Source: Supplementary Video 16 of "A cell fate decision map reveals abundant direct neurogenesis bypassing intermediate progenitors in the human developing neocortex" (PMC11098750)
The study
The authors film basal radial glial (bRG) cells, neural progenitors that typically carry long processes, in slices of human fetal cortex and of cerebral organoids grown from human iPS cells. They then fix and immunostain the slices and find the same cells again, to learn the fate of each daughter.

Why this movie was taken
It belongs to the experiments on Notch signalling in bRG daughters, in week 8–11 organoid slices stained after filming for HES1 (a Notch target), EOMES (intermediate progenitors) and NEUN (neurons). None of these stains is in the movie. Single greyscale panel: GFP delivered by retrovirus fills sparse infected cells and their processes; it does not report fate or Notch activity. Spinning-disk maximum projections of 80–100 µm stacks, 20x objective. The printed clock runs from 27:00 to 45:00, read as hours:minutes (slices were filmed for about 48 h); about 15 min per frame, estimated from the clock and frame count. Scale bar 20 µm.

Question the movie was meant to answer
How do the labelled progenitor's soma and processes behave around division, and where are its daughters by the end, so that they can be matched to the stained slice?

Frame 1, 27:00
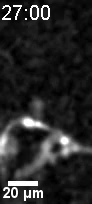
Basal radial glia are neural progenitors that have left the ventricular surface but usually keep a long process, toward the pia, the ventricle or both, supported by a microtubule and intermediate-filament cytoskeleton. In human cortex many bRG cells move their soma abruptly along this process just before dividing, a jump known as mitotic somal translocation that depends on non-muscle myosin II and ROCK [PMC6710321]. The soma then rounds up and splits, and the daughters may stay progenitors, become intermediate progenitors or become neurons directly. Notch signalling between neighbouring cells, read through HES1, favours the progenitor state. This movie can supply only lineage and position; daughter identity comes from staining the slice afterwards.

At 27:00 several GFP-filled cells or processes overlap, while the tissue beyond them holds almost no infected cells. A thin fibre arches through a bright swelling about 16 µm long and 7 µm wide, and a broader, dimmer process runs obliquely to meet it near a compact bright spot about 7 µm across. These swellings could be small somata, varicosities or overlapping processes, because the projection flattens depth. I see no large rounded soma or paired daughters, so nothing here identifies a cell in mitosis, and the progenitor to be followed is still uncertain.

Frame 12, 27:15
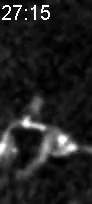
The GFP-filled cells are remodelling their processes within a quarter of an hour, while their longer processes hold their course. On the arching fibre, the swelling has drawn out into a small knob with a short bump on its outer side and a bright stretch along the shaft. This fits cytoplasm shifting along the process or a small protrusion forming, probably driven by actin and microtubule motors. The oblique process keeps its far end in place, but the short spur near its upper part is gone, and a thin strand now runs to the base of the fibre that leaves on the opposite side.

Beside that strand, a second bright spot has strengthened about 8 µm from the first, where only a dimmer lobe lay before. A pair of spots could suggest daughters, but no rounded mother cell preceded them, so converging processes or cytoplasm pooling in varicosities is as likely. Neither division nor somal translocation is established.

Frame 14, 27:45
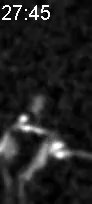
The two bright bodies beside the oblique process behave more like mobile lobes of one cell, or two small cells in close contact, than daughters just born. They draw together into a single mass by 27:30, then show as two again by 27:45, about 6 µm apart and stacked at a new angle. Cytokinesis would not normally run back and forth like this, so the pairing is weak evidence for division, although overlap in depth could also merge and separate them. The strand that looped beneath them is no longer visible, probably retracted into the mass, while the fibre leaving the far side persists, as expected if a stable process anchors the cell.

On the arching fibre, the outer bump has grown into a rounded bulb, now almost separate from the shaft, which suggests cytoplasm filling a short side protrusion. The oblique process has straightened, and a thin extension now continues from its lower end, either new growth or a fibre coming into the imaged depth.

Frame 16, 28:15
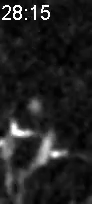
The small bright bodies now look more like transient swellings of processes than daughter cells. The pair beside the oblique process moves slightly apart by 28:00, to about 8 µm, but at 28:15 only the lower one remains, drawn out along the fibre leaving the far side. A daughter soma would not normally vanish within 15 minutes, and a deep projection makes simple loss of focus less likely. The upper body was probably a mobile varicosity or protrusion whose cytoplasm flowed back into its cell, although death or overlap with a neighbour cannot be excluded.

As it disappears, the oblique process sharpens, brightens and reaches past the junction, perhaps taking up that cytoplasm. Its broad part, roughly 7–8 µm wide, could hold an elongated soma, but no nucleus can be identified.

On the arching fibre, the bulb has collapsed back into a continuous elbow, so that protrusion was reversible. I see no mitotic rounding.

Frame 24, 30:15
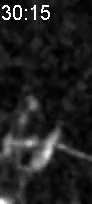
The oblique structure now looks more like an elongated soma with tapering ends than the process I called it earlier. It stays 7–9 µm wide for two hours with its lower end almost fixed, while its upper end draws out and lengthens it from about 18 to 28 µm, as a cell extending a process from a settled soma would. A nucleus inside would explain the stable thick part, though none is resolved. It neither rounds up nor jumps along its axis, so it shows no sign of mitosis or somal translocation yet.

Its lower process is remodelled: the straight trailing fibre gives way by 29:30 to a hooked one curving around a dark gap. On the opposite side, the bright swelling separates from the soma by 28:30 and brightness then appears farther out, until a thin, straight fibre remains at 30:15. Cytoplasm probably moved outward along it, but whether this fibre belongs to the soma or only crosses it is unclear.

The arching fibre's bright elbow breaks into faint spots within 45 minutes, suggesting retraction or fragmentation, yet by 30:15 a beaded segment again reaches toward the soma from that side. A compact body above stays put until 30:00, then dims beside a second spot, too briefly to call division.

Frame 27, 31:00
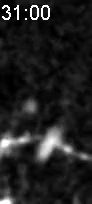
The spindle-shaped soma is contracting toward its upper end. It keeps its elongated form through 30:45, while the hooked lower process thins. By 31:00 the soma is about a quarter shorter, blunter and more evenly bright, and its lower end has drawn up several micrometres with no visible connection to the hook. Actomyosin contraction behind the nucleus could produce this, either as a small soma movement or the start of pre-mitotic rounding. The cell is still clearly oblong, so neither translocation nor mitosis is established.

Above the soma, a thin process appears to extend by 30:45, with a detached segment beyond it, but is lost by 31:00, perhaps a brief exploratory extension.

The fibre on the far side now meets the soma and carries beaded swellings, one apparently moving outward. A faint strand also links the soma to the opposite branch, so one fibre may simply cross this cell. The compact body above persists alone, weakening any suggestion of paired daughters there.

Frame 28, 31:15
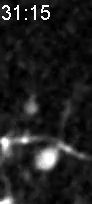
The spindle-shaped soma has rounded up within 15 minutes, the first good sign that this progenitor is entering mitosis. It is now close to spherical, roughly 12 by 16 µm with its long side still toward the fibre, and much brighter, as expected when cytoplasm gathers into a thicker body. In other cells, cortical actomyosin tension and osmotic swelling drive such rounding and make room for the spindle. A dying cell can also round up, but I see no blebs or fragments; division itself is not yet visible.

The upper end has withdrawn and the lower end advanced, moving the soma's centre about 9 µm downward, slightly more than undoing its shift toward the upper end by 31:00. This could be a short mitotic somal translocation, though rounding at one end of the spindle would look similar. The textbook jump runs along the basal process toward the pia [PMC6710321]; this move is away from the only visible process, and the tissue axis is not marked here.

A thin process reappears above, in line with the former soma axis, so it is probably a retained radial process rather than an exploratory extension. Human radial glia can keep their fibre through mitosis as a barely visible, beaded thread [PMC5290330]. The beaded fibre now runs unbroken past the soma, favouring a crossing neighbour.

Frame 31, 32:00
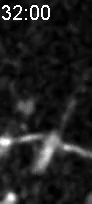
The progenitor has probably left mitosis and may have divided, though two separate daughters cannot yet be counted. It stays round through 31:30, about 12 by 15 µm and clear of the crossing fibre, then by 31:45 lengthens into a tapered rod with a dimmer lobe on its upper flank. By 32:00 it spans roughly 25 µm and is only about 8 µm wide. Rounding that lasts under an hour fits a mitosis, with cortical tension falling at exit as the cell body spreads along its old axis. The dim lobe could be a second daughter, and the lower brightness could reflect cytoplasm spread over a larger area or shared between two cells. No cleavage furrow is visible; it could fall between frames, or the cell may have rounded and respread without dividing.

The faint upper process persists throughout and now meets the upper end of the rod, strengthening the case for a radial process retained through rounding. If there are two daughters, the upper one has probably inherited it.

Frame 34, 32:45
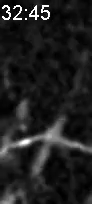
The progenitor keeps stretching along its old radial axis, and the division I suggested still cannot be confirmed. Its body lengthens frame by frame from about 25 to 43 µm, becoming dimmer and slightly thinner, as expected if the same cytoplasm is spread along a longer cell. Its lower end barely moves, so most of the growth is at the upper end, which pushes past the crossing fibre and tapers along the course of the upper process. That process carries a swelling at 32:15 and is lost near the cell by 32:30; by 32:45 only a dim streak remains farther out. The cell may be rebuilding a thick leading process after rounding.

The dim flank lobe has gone, which weakens it as a second daughter. Two daughters could instead lie end to end above and below the crossing: the body is even at 32:30, but by 32:45 a dimmer waist lies just below the fibre. It is too shallow to count as a boundary.

On the crossing fibre, a varicosity brightens without clearly moving while smaller beads come and go, so cytoplasm is probably pooling in a neighbour's process rather than travelling toward the soma.

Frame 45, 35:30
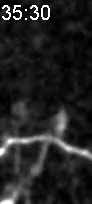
The stretched progenitor has resolved into two parts, which makes division more likely without proving it. At 33:00 a dark gap opens just below the crossing fibre, with an ovoid body about 13 by 7 µm, probably a soma, above it and a rod about 8 µm across at its base below it. The upper extension I read as a leading process was therefore cell body, or filled with it soon afterwards. The gap partly refills from 33:15, so a thin bridge, or one part regrowing toward the other, is possible. The upper body stays within a few micrometres of this place, compacting to about 11 by 8 µm by 34:30 and then drawing out into a pointed spindle about 15 µm long, as a cell regrowing a process would.

Below the fibre, the rod keeps its lower end in place but thins to about 6 µm and dims, and by 35:30 it carries a swelling about 7 µm wide at that end. It could be a second, slender daughter, or the trailing process of a single soma that moved up. A second gap, now above the fibre, separates soma from rod between 34:30 and 35:00, which favours two cells, but a faint haze crosses it. The strand now running from the swelling to the bright body entering below may be a regrown process or only overlap.

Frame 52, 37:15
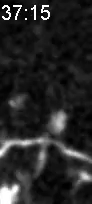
The upper body keeps behaving like a soma, while the part below the crossing fibre remains hard to assign. The upper body holds its place and, after staying spindle-shaped through 37:00, loses its pointed tip and widens from about 7 to 9 µm. It is still oblong and shows no new mitotic rounding.

Below, the swelling I offered as a slender daughter spreads into an even, curved rod about 6 µm wide by 36:00, and a smaller thickening sits nearer the fibre from 36:15 onward. A nucleus should not dissolve like this, so mobile cytoplasm in a varicosity is likelier than a fixed soma at that end; a nucleus sliding up inside a slim cell is the alternative, since GFP fill does not mark it. From 36:15 to 36:45 a faint strand continues the rod past the crossing, beside the soma rather than into it. The rod may therefore be a separate process, or a slim cell, rather than this soma's trailing process. Division remains unproven.

The strand to the bright lower neighbour is lost by 37:15, probably a transient contact or overlap. Another GFP-filled cell or process enters on the opposite side from 36:30.

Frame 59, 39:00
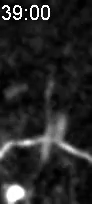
Two slender GFP-filled bodies now lie side by side, which makes a pair of daughters more plausible, although the division itself remains unseen. The upper soma narrows from 37:45, briefly carries a thin tip, and by 39:00 its lower end reaches the crossing fibre. The rod below pushes past that fibre by 38:15 and runs parallel to the soma, separated by a thin dark gap. As its thick part shifts upward, its lower end tapers and draws up by some 6 to 8 µm, and a fine process now continues about 24 µm above it. Coordinated advance of cytoplasm and a leading process suggests a slim migrating cell more than a simple process. In other human radial glia, the daughter that lacks the old fibre grows its own along its sister's [PMC5290330]; this new process beside the soma could be that, but no old fibre is visible to follow. A thick process refilling with cytoplasm could still look like this, and no nucleus is resolved.

The bright lower neighbour becomes a compact sphere by 38:45, perhaps rounding for mitosis, or a soma moving fully into view. On the opposite side, another cell's short process extends by 37:45, then withdraws, leaving no lasting contact.

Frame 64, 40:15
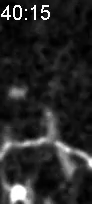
The two slender bodies slide past each other in opposite directions, which favours two separate motile cells over one cell and its process. The former upper soma shortens toward the crossing fibre through 39:45, then apparently passes it within half an hour, its bulk moving roughly 25 µm. At 40:15 a tapered body about 19 µm long lies below. A faint strand and then a bright spot appear there first, as if a new leading process formed and the soma followed. In other migrating neural cells, microtubule motors and actomyosin drive such jumps.

The former lower rod withdraws its lower end and lies wholly above the fibre by 40:15. Its long upper process reaches about 10 µm farther between 39:00 and 39:30, then fades from 39:45 as a small knob forms at its base. They could be daughters that have swapped places. Each keeps its side of the other throughout, which supports the exchange, although their overlap at 40:00 leaves identities uncertain and does not prove sisterhood.

The bright neighbour stays compact without dividing and appears to retain a thin process, weakening my suggestion of mitosis.

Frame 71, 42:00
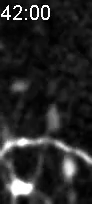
The two slender bodies are pulling their cytoplasm into compact somata on opposite sides of the crossing fibre, which strengthens the case for two separate cells. In the lower one, brightness gathers at the far end from 40:30; its tail toward the fibre then shortens, leaving by 42:00 an ovoid about 13 µm long and 8 µm wide, clear of the fibre. Drawing in a trailing process would do this, probably through actomyosin contraction at the rear. The upper body loses its terminal knob, separates from the fibre by 41:00, and shows a fine upper process at 41:45 that is not visible at 42:00. Their centres now lie about 34 µm apart, useful positions for matching to stains, although sisterhood is still inferred.

The bright neighbour changes from round to broad and angular without dividing. A thin process from one corner, faint at 41:30, nearly reaches the crossing fibre by 42:00, further weakening the mitosis reading. On that fibre, one varicosity brightens and holds its place, suggesting pooled cytoplasm.

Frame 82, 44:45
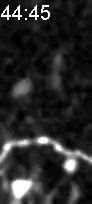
The two candidate daughters now behave differently: the upper one migrates away in a jump while the lower one settles. The upper body holds its place until 43:30, then thins and stretches outward from 43:45, to nearly 30 µm long at 44:00, and by 44:15 its bulk sits roughly 24 µm farther along the same axis. This pause-and-jump pattern, with a process leading, fits saltatory migration. By 44:45 it is a dim, drawn-out body with two swellings, so its nucleus cannot be placed exactly. Its rear now lies level with a dim cell that was already there, which should not be taken for its sister.

The lower body rounds by 42:30 and stays against the crossing fibre, about 8 by 10 µm, with a fine lower process at times. It is smaller than the earlier mitotic sphere, so a second division is unlikely; a dying cell is possible, but no fragments appear.

The crossing fibre gains varicosities without breaking. The bright neighbour replaces its thin process with shorter, broader protrusions and still does not divide.

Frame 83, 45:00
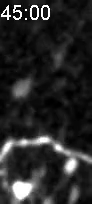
The upper candidate daughter draws in its rear while its front nearly stops. The rear of its two swellings has largely gone, while the front one, about 16 µm ahead of it, moves only 1–2 µm and is no brighter, with a faint streak ahead that could be a leading process. Draining of the rear into a longer process would look like this, but forward flow is unproven, and at this near-background level loss from the imaged depth would look similar. The dim cell beside it stays put.

The lower candidate stays under the crossing fibre, changing from round to slightly oval without dividing or fragmenting, which further weakens the death reading. The bright neighbour becomes rounder at its margin but keeps a dim, broad protrusion.

The movie ends with the candidates roughly 70 µm apart, the lower well placed for matching to the stain and the upper only approximately. The rounding at 31:15 remains the best evidence for mitosis, but no cleavage was seen and their positions overlapped at 40:00, so sisterhood is inferred. Their different motility does not reveal fate or Notch activity.

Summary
Basal radial glia are progenitors that combine division with a long process, so their cytoskeleton must round the soma for mitosis and then rebuild an elongated shape. Here a spindle-shaped GFP-filled cell, drawn out to about 28 µm by 30:15, shortened and rounded up to roughly 12 by 16 µm at 31:15. A thin process remained in line with its axis, consistent with a radial process kept as a faint thread, as in other human radial glia [PMC5290330]. Its centre moved first about 6 µm up, then about 12 µm down by 31:30. By 31:45 it was respreading along that axis, reaching about 43 µm by 32:45. At 33:00 it parted into an upper body and a lower rod, which by 39:00 were slender parallel bodies, probably daughters. Around 40:00 they appeared to slide past each other, and by 42:00 they had compacted on opposite sides of a crossing fibre. The upper jumped about 24 µm outward between 43:30 and 44:15, while the lower rounded and stayed. By other work, Notch signalling can bias such daughters toward the progenitor state, but nothing here reports it.

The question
The movie answers it partly. The soma elongates (by 30:15), rounds (31:15–31:30) and respreads along its former axis (31:45–32:45), with a thin process visible above it during rounding. The soma's net shift into mitosis was under 10 µm, whereas a full mitotic somal translocation can cover tens of micrometres; rounding at one end of the cell could mimic so small a move. No cleavage is visible, though it could fall between frames 15 minutes apart. The two parts at 33:00 are inferred daughters; a thin link partly returned afterwards, and their overlap at 40:00 blurs which is which. At 45:00 the lower candidate is a compact soma just below the crossing fibre, easy to match to a stain. The upper is near background, roughly 70 µm away, and its match is uncertain. Fate and Notch activity cannot be read.

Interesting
First, the candidate daughters seem to exchange sides of the crossing fibre (39:00–42:00), after about two hours lying side by side. If real, position soon after division would not predict final position, and prolonged contact could allow Notch signalling between them, which is a guess. Confidence is moderate, because each keeps its side of the other as they pass. A nuclear reporter with a membrane label, imaged in three dimensions, would test it, and a live HES1 reporter would test signalling; one has been used in cultured human neural stem cells [PMC8836802].

Second, one candidate jumps and extends while the other rounds and settles (43:45–45:00). This could reflect unequal inheritance of the radial process or different maturation. I am fairly sure of the difference in behaviour, but not of its cause. Tracking many pairs with process inheritance scored, then staining them, would show whether motility predicts fate.

Third, the crossing fibre persists from 31:15 to 45:00 while cells pass it; its main varicosities largely hold their places and new ones appear late. It may be a stable neighbouring process that serves as a migration or contact substrate. Its persistence is clear, but its role is speculative. Two-colour sparse labelling and laser cutting of the fibre would test it.

